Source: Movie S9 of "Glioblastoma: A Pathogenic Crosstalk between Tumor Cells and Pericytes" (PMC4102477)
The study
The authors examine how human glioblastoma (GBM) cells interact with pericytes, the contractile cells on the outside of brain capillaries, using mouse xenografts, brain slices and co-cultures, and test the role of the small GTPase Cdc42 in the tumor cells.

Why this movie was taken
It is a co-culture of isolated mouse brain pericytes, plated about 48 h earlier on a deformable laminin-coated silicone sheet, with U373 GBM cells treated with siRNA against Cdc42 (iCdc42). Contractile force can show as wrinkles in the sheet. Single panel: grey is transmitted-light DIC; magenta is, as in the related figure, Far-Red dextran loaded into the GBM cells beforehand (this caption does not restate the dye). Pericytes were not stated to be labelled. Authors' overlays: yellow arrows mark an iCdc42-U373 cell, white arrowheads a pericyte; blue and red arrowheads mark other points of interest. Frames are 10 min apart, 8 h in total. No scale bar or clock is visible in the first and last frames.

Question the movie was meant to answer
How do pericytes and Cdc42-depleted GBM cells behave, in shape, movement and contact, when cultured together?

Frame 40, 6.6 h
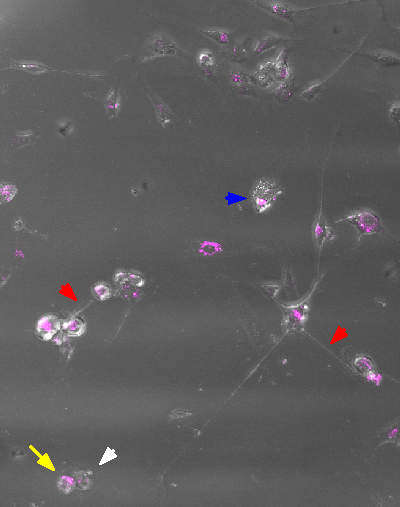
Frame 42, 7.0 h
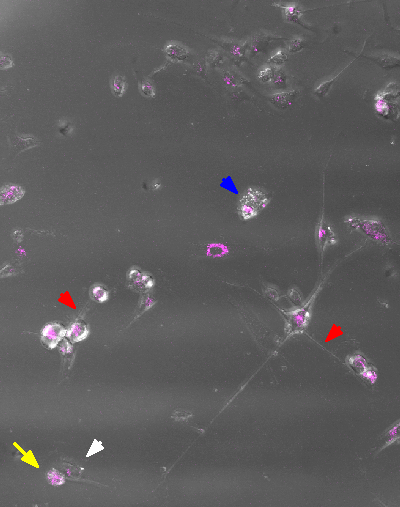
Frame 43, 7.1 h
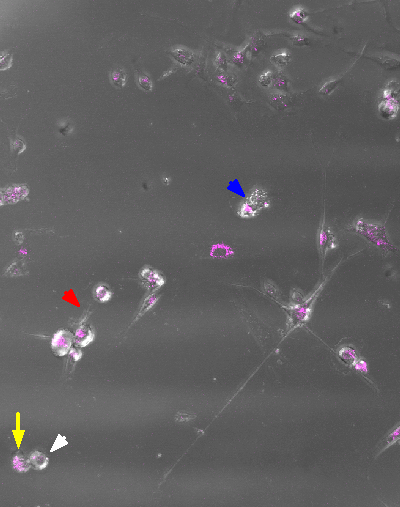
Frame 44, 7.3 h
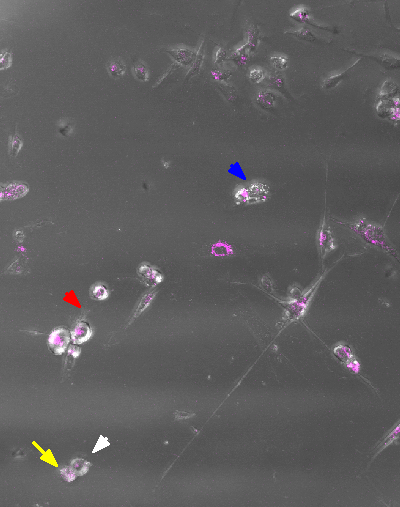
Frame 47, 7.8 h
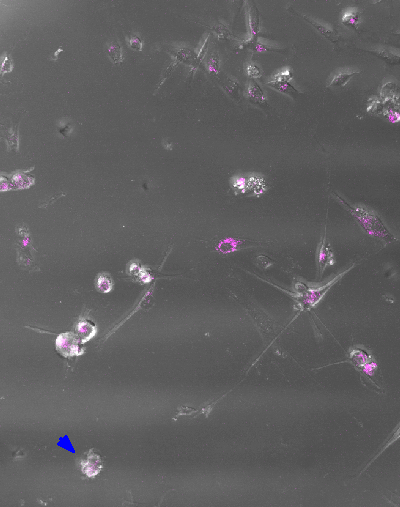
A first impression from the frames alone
Pericyte reaches the passive iCdc42 cell and the two become one granular, dextran-containing mass. Seen: first contact at 6.5-6.6 h with no tumor-cell protrusion, two bodies until 7.7 h, then one lobed mass at 7.8-8.0 h with dextran inside. The authors move the blue marker onto it. Established: brain pericytes can be phagocytic in other settings. Inference: engulfment, about 1.3 h from contact to loss of the boundary. Fusion, overlap or a dying pair remain possible, and the merged state is filmed for only two frames.

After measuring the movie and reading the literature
Pericyte catches tumor cell; pair becomes one mass
In one filmed pair, a brain pericyte that already carried some dye crawled to a round, Cdc42-depleted tumor cell, stuck to it, and about 80 minutes later the two looked like one lumpy mass; the authors already report this as engulfment, but the film cannot prove it.

What cannot be tested comes first. This file has no membrane label, z-stack, death marker or control-siRNA arm, and it stops two frames after the merge. Killing, completed ingestion and dependence on Cdc42 loss are therefore untested here. An automatic body count also failed: it called one body in frames where two are plain to the eye.

What is seen, in 1 of 1 marked pair, matches the first reader. The tumor cell is round and nearly passive. The pericyte wanders off, returns and touches it in frame 39, with no visible tumor protrusion. Two bodies can be told apart by eye through frame 46, then one lobed, granular body with magenta inside in frames 47-48, about 80 min after contact.

The cells were probably attached. Between frames 42 and 44 the pair moved about 40 px left and 50 px back together, while the field shifted by only 1-3 px.

Several results count against a simple engulfment story. The pericyte carried dextran from frame 1, so dextran in the mass says little. The pair's magenta halves at frame 44 but partly recovers at frame 48, and another cluster dims late too. In the same movie, 2 of 2 other clusters I inspected looked merged and later loosened or broke up. In Movie S8, a similar catch, bright round bodies remain to the last frame. Movie S7 shows merging that the authors call merging.

For envelopment, Figure S9 I shows a dextran core inside a clear vesicular rim, and Figure S2 H shows bead uptake by these pericytes. I give at least partial envelopment 45%, reversible stacking 28%, dying cells 14%, fusion 8%, reverse cell-in-cell 5%.

None of this is new. The Movie S9 caption says the cell is chased and finally engulfed, and Figure S9 I presents what appears to be this pair as killed and engulfed. The nearest other paper I opened reports pericytes engulfing pre-killed glioblastoma cells (PMC8997287). What is left is a caution: for this pair, the published claim rests on two final frames. Only the joint movement of the pair goes unmentioned in the passages I read, and it is a single excursion. Interest is low.

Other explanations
1. Adhesion and stacking of two cells that may separate later: 0.28. For: 2 of 2 inspected clusters were reversible; magenta recovery at frame 48. Against: texture changes and the internal boundary is gone by eye. Not excluded, filming stops.
2. Blebbing or death of one or both attached cells as the main cause: 0.14. For: ragged outline and peripheral vesicles. Against: no death marker either way; can coexist with phagocytosis.
3. Fusion: 0.08. For: the authors show merging and double-labeled cells with tumor cells not stated to be iCdc42 and admit doubt between fusion and phagocytosis for xenograft hybrids. Against: the end body is granular and lobed, while the S7 product is one compact cell that migrates off.
4. Reverse cell-in-cell: 0.05. For: in frames 44-46 the dextran lobe lies against a smooth ring-like pericyte. Against: no surrounding magenta rim.

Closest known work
PMC4102477 (source, opened in part): the same event, reported as engulfment. Nearest other, PMC8997287 (opened by keyword): wild-type and CMA-deficient pericytes engulf DiI-labeled glioblastoma cells; same cell types, but prey were staurosporine-killed floating cells, fixed after 2 h, no Cdc42 change and no live chase. PMC5620282 (opened by keyword): GBM contact makes pericytes immunosuppressive; phagocytosis only as background in passages read. PMC5824614 (opened by keyword): human brain pericytes take up beads. PMC10177553, PMC11120873: search result only, not opened. Left as new: nothing about the event itself; only the unmentioned joint movement of one pair.

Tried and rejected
Automatic body count: fails on frames with two visible cells. Magenta centering as proof of uptake: the mask often held only the tumor cell. Dark spot at lower left as a stage marker: it did not follow a whole-field jump of (-7,-20) at frame 26. Halved magenta as digestion: it partly recovers, is thresholded and saturated, and another cluster also falls late. Dextran in the final mass as uptake: the pericyte had dextran at frame 1. Hub cell as dye control: it leaves its box.

